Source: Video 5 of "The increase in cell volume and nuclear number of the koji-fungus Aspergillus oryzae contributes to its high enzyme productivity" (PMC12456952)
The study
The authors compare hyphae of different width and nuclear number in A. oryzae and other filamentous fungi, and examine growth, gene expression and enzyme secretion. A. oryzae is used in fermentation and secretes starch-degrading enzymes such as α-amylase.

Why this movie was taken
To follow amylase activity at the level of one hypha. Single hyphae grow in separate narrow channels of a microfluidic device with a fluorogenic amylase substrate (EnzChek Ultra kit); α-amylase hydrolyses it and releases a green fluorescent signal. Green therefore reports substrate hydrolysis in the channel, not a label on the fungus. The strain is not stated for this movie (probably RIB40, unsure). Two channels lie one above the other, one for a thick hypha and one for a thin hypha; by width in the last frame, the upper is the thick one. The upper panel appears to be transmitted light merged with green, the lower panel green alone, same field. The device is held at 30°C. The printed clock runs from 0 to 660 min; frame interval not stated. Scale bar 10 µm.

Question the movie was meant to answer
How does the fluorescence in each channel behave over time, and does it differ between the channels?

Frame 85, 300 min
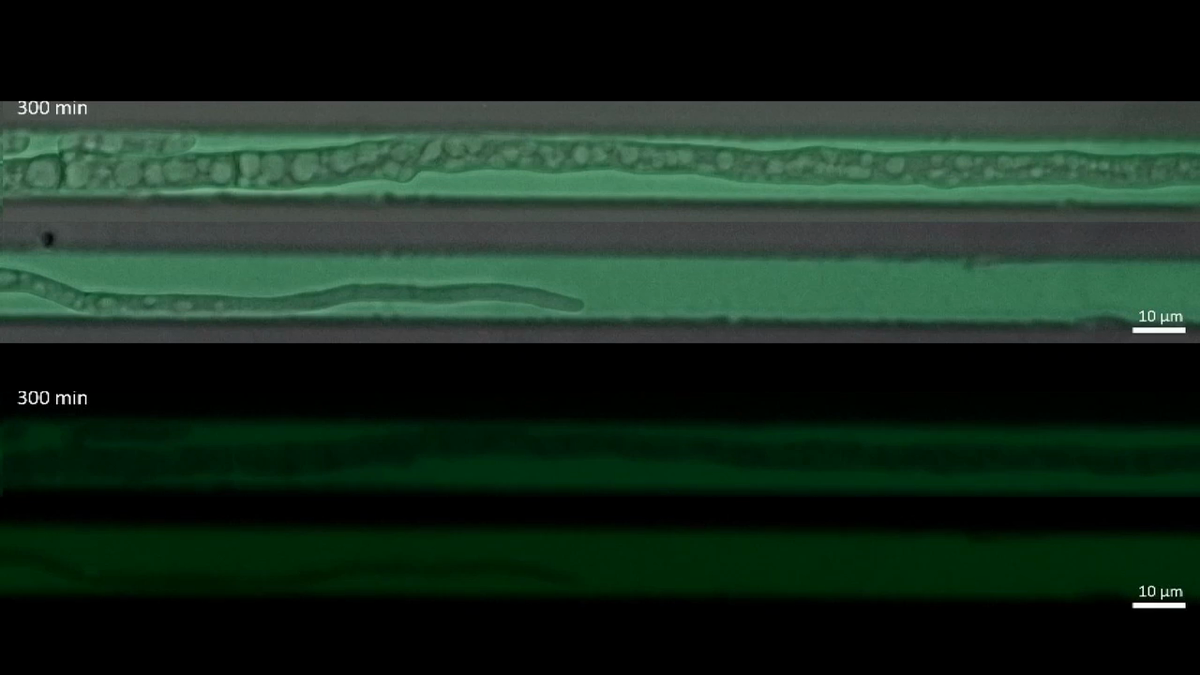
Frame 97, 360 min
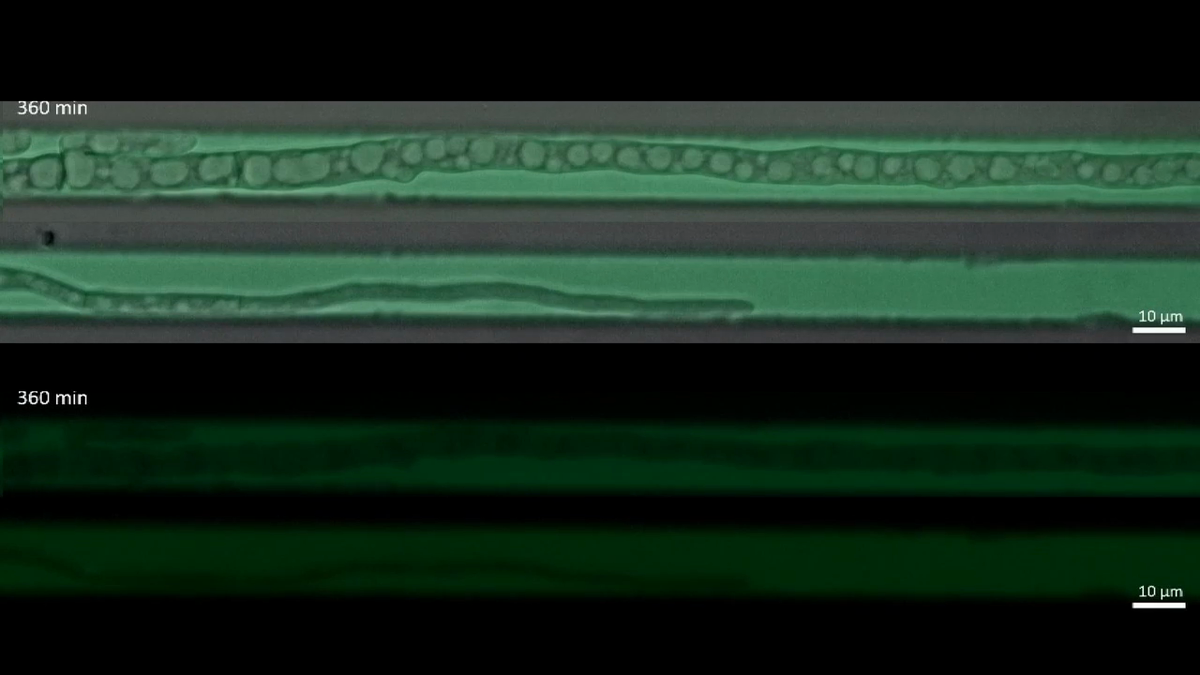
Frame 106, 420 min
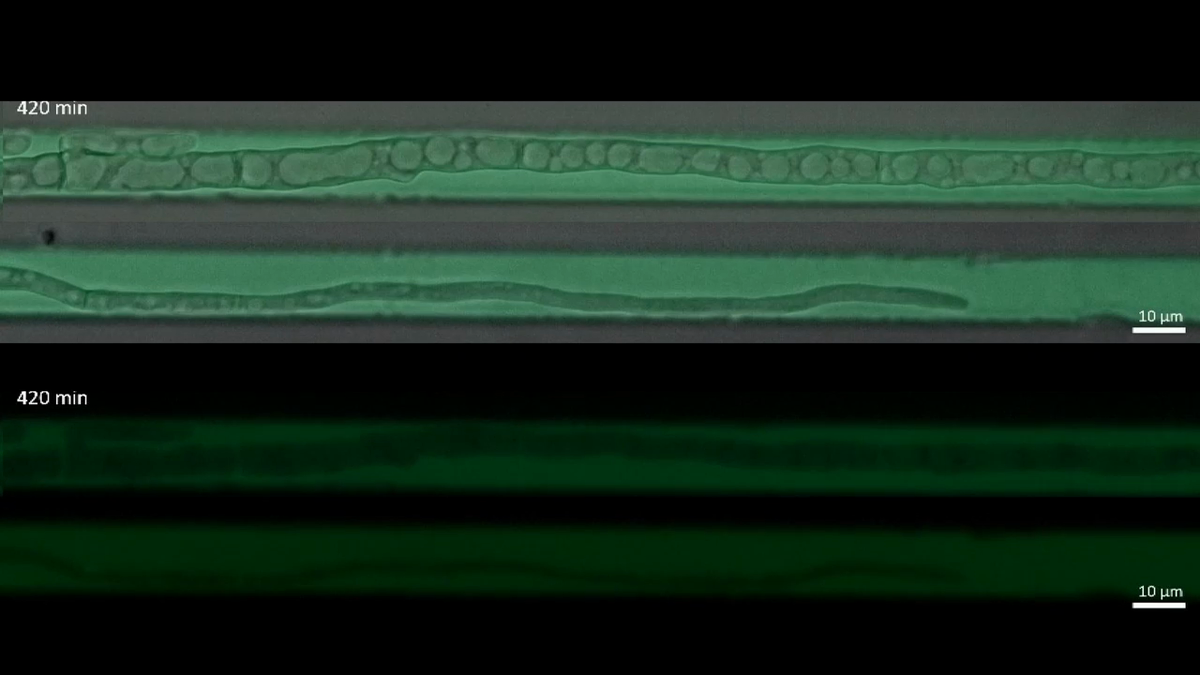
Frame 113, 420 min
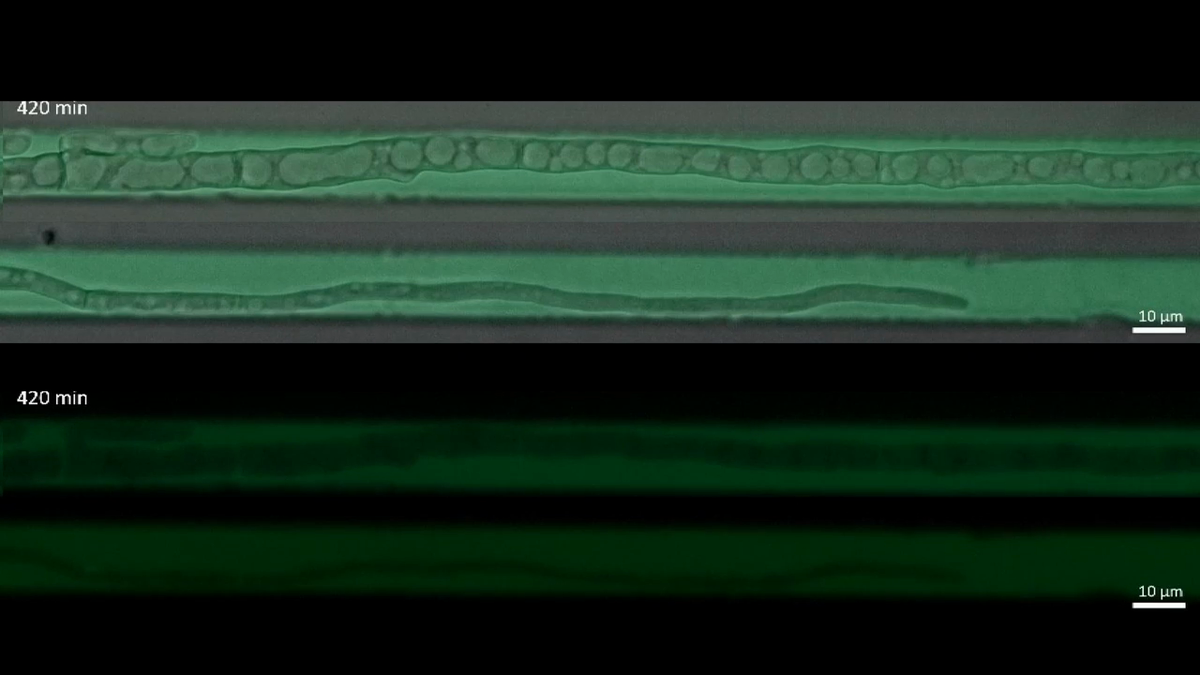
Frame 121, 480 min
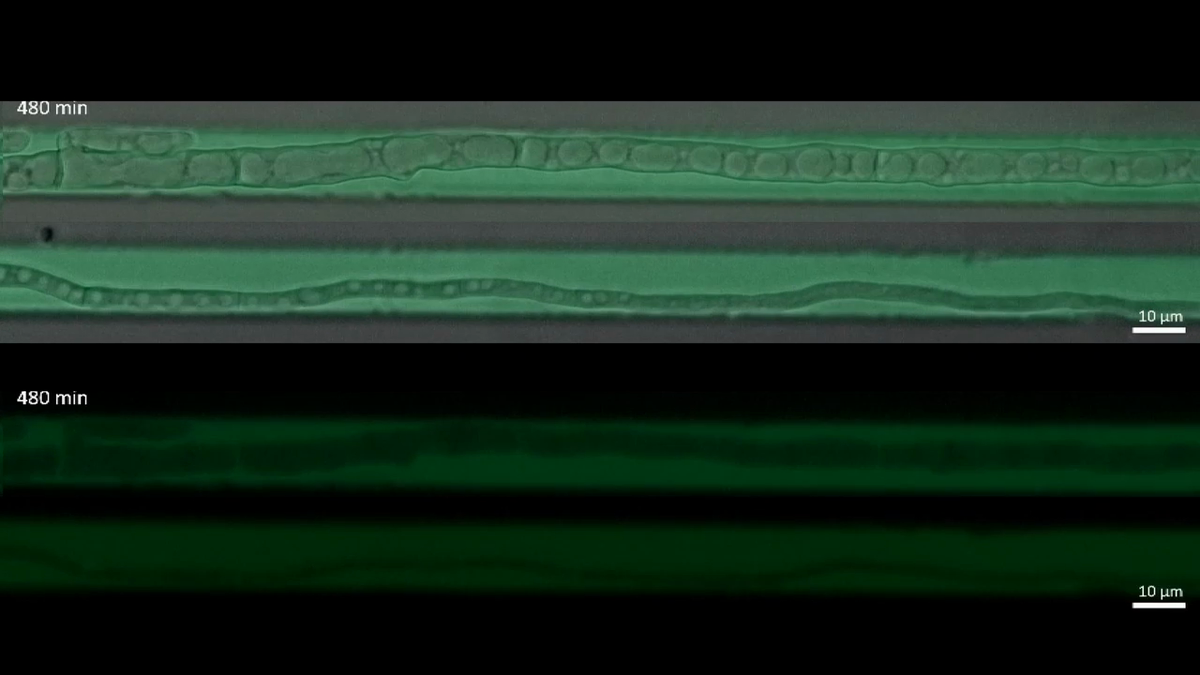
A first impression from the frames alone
Measurable hydrolysis begins only after the growing tip has passed. Seen: the tip crossed the view from 0 to 240 min with no rise and no halo. The medium beside the old, septate, vacuole-filled tube then rose to about 40% above its start by 660 min. Known: tips are regarded as the main site of enzyme secretion in filamentous fungi. Inference: subapical compartments or septa may contribute, or released and wall-held enzyme may keep working. Late α-amylase induction, or product diffusing from the unseen tip or other hyphae, would also give this timing.

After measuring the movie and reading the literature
Enzyme signal rises late; its source is unclear
In one narrow channel holding one thick koji-mould hypha, the starch-digestion signal is flat for about three hours and then climbs by about half, at nearly the same time all along the view, and this hourly movie cannot tell whether the growing tip or the older part of the hypha released the enzyme.

The tests that would settle this finding, an isolated old segment, a flushed channel, an amylase reporter and an empty channel in the same movie, cannot be run on these files. What follows rests on one thick hypha, one thin hypha and twelve hourly exposures.

The late rise is real. Beside the thick hypha the medium stays within about 2% of its start to 180 min in the widest strip, then climbs to about 1.5 times by 660 min. The thin channel changes by about 7% in the same exposures, so lamp or display changes do not account for it. Nothing brightens ahead of the thick tip beyond a few per cent.

That hydrolysis begins only after the tip has passed is not established. The fitted onset, 2.8 h (2.2-3.6 h), cannot be separated from the tip's exit near 195 min. Along the hypha, 13 of 13 bins gained 13-17% between 180 and 300 min although the tip passed them over nearly two hours. I first read that as evidence against local secretion. It is not: small solutes probably cross the 226-um view in minutes, so any source would brighten the view together and leave a gradient of a few per cent at most (assumed diffusion coefficients). For the same reason the missing halo does not argue against tip secretion, and brightening beside old hypha does not argue for secretion there.

Some measurements go against a fully mixed channel. Positions passed early gained 4-6% by 240 min against 1-3% for late ones, and the older side gained slightly more late on (1.33 against 1.28). Older compartments would give this; so would a source to the left, dilution from the right, focus or strip width, and the slope is reversed between 240 and 300 min. A steady build-up from the start also fits less well than a switch-on.

I also withdraw the thin hypha as a counter-example. Its +2 to +4% ahead of the tip at 360 min is within the scatter of earlier exposures, and in Fig. 3D the empty channel about equals the thin ones at 8 h.

The source paper plots the late rise in two of two other thick hyphae (Fig. 3D) and does not discuss tip position in the passages read. Amylase at septa and amylase mRNA along whole hyphae are already described in A. oryzae.

Verdict: late rise seen and already plotted; its cause and its site are untested. Tip exit, hyphal age and clock time remain confounded in this hypha.

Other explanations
1. Older compartments, septa or side walls release a substantial share. About 35%, not exclusive of the best explanation. FOR: slightly larger gain on the older side (300-660 min about 1.33 v 1.28, slope -0.6% per 100 px, p=4e-6 over neighbouring, non-independent bins; thin slope not significant); early-passed bins gain first by a few per cent; AmyB-EGFP at septa and amyB mRNA in basal hyphae. AGAINST: a source to the left, dilution from the right, focus or strip width would do the same; the slope is reversed from 240 to 300 min.
2. Enzyme left behind by the tip keeps working. About 50% as a contributor. FOR: ordinary kinetics. AGAINST: steady build-up fits less well. Nothing separates it from rival 1.
3. Late induction or release from glucose repression. About 35% as a contributor. FOR: apparent switch-on; 10 g/L glucose in the standard medium, and glucose represses amylase genes. AGAINST: medium for this assay not stated; synchrony of the thin channel not shown.
4. Product from the unseen tip as sole source. About 10%. AGAINST: no late gradient rising to the exit; weak evidence because of mixing.
5. Imaging artefact for the main rise. Under 5%: thick changes 50%, thin 7% in the same exposures. Focus may sharpen the 240-300 min step.

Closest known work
Nearest: PMC12456952 (source, opened in passages): same assay, late rise plotted in Fig. 3D. Left as new: only the alignment with tip position in one hypha, which does not establish a cause.
PMC10020217 (passages read): forerunner single-hypha device in T. reesei; signal followed elongation rate and was uniform along 500 um from the tip. Differs: 4-MU accumulates inside hyphae, other enzyme.
PMC8303533 (passages read): review; AmyB-EGFP at tip and septa of A. oryzae (citing Hayakawa et al. 2011, not opened). Same idea of subapical release; labelled enzyme, not hydrolysis.
PMC7536267 (passages read): amyB mRNA throughout hyphae; suggests intercalary secretion; no activity in medium.
PMC12069525 (passages read): subapical exocytosis in T. reesei.
PMC6972715 (passages read): secretion and glaA expression differ among hyphae; not tip versus subapical.

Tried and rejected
Thin channel as a control for tip exit: rejected after row-by-row and misalignment tests and the empty curve of Fig. 3D. Equal timing along the hypha as a test of local secretion: rejected, mixing predicts it. Ratio to the thin channel as lamp control: shown only as a check. Brightest-rows and whole-channel sums (sums fall when the hypha displaces medium). Automated tip finding failed (thick all 1199; thin unreliable); tip positions were read from images and difference maps. Hinge, quadratic, power and linear fits: hinge best, 12 points. Thin septum lines brighten late (core at x 235: 29 to 41 counts from 300 to 660 min, adjacent interior 27-32): could be medium or out-of-focus light at the cross-wall, so not used.

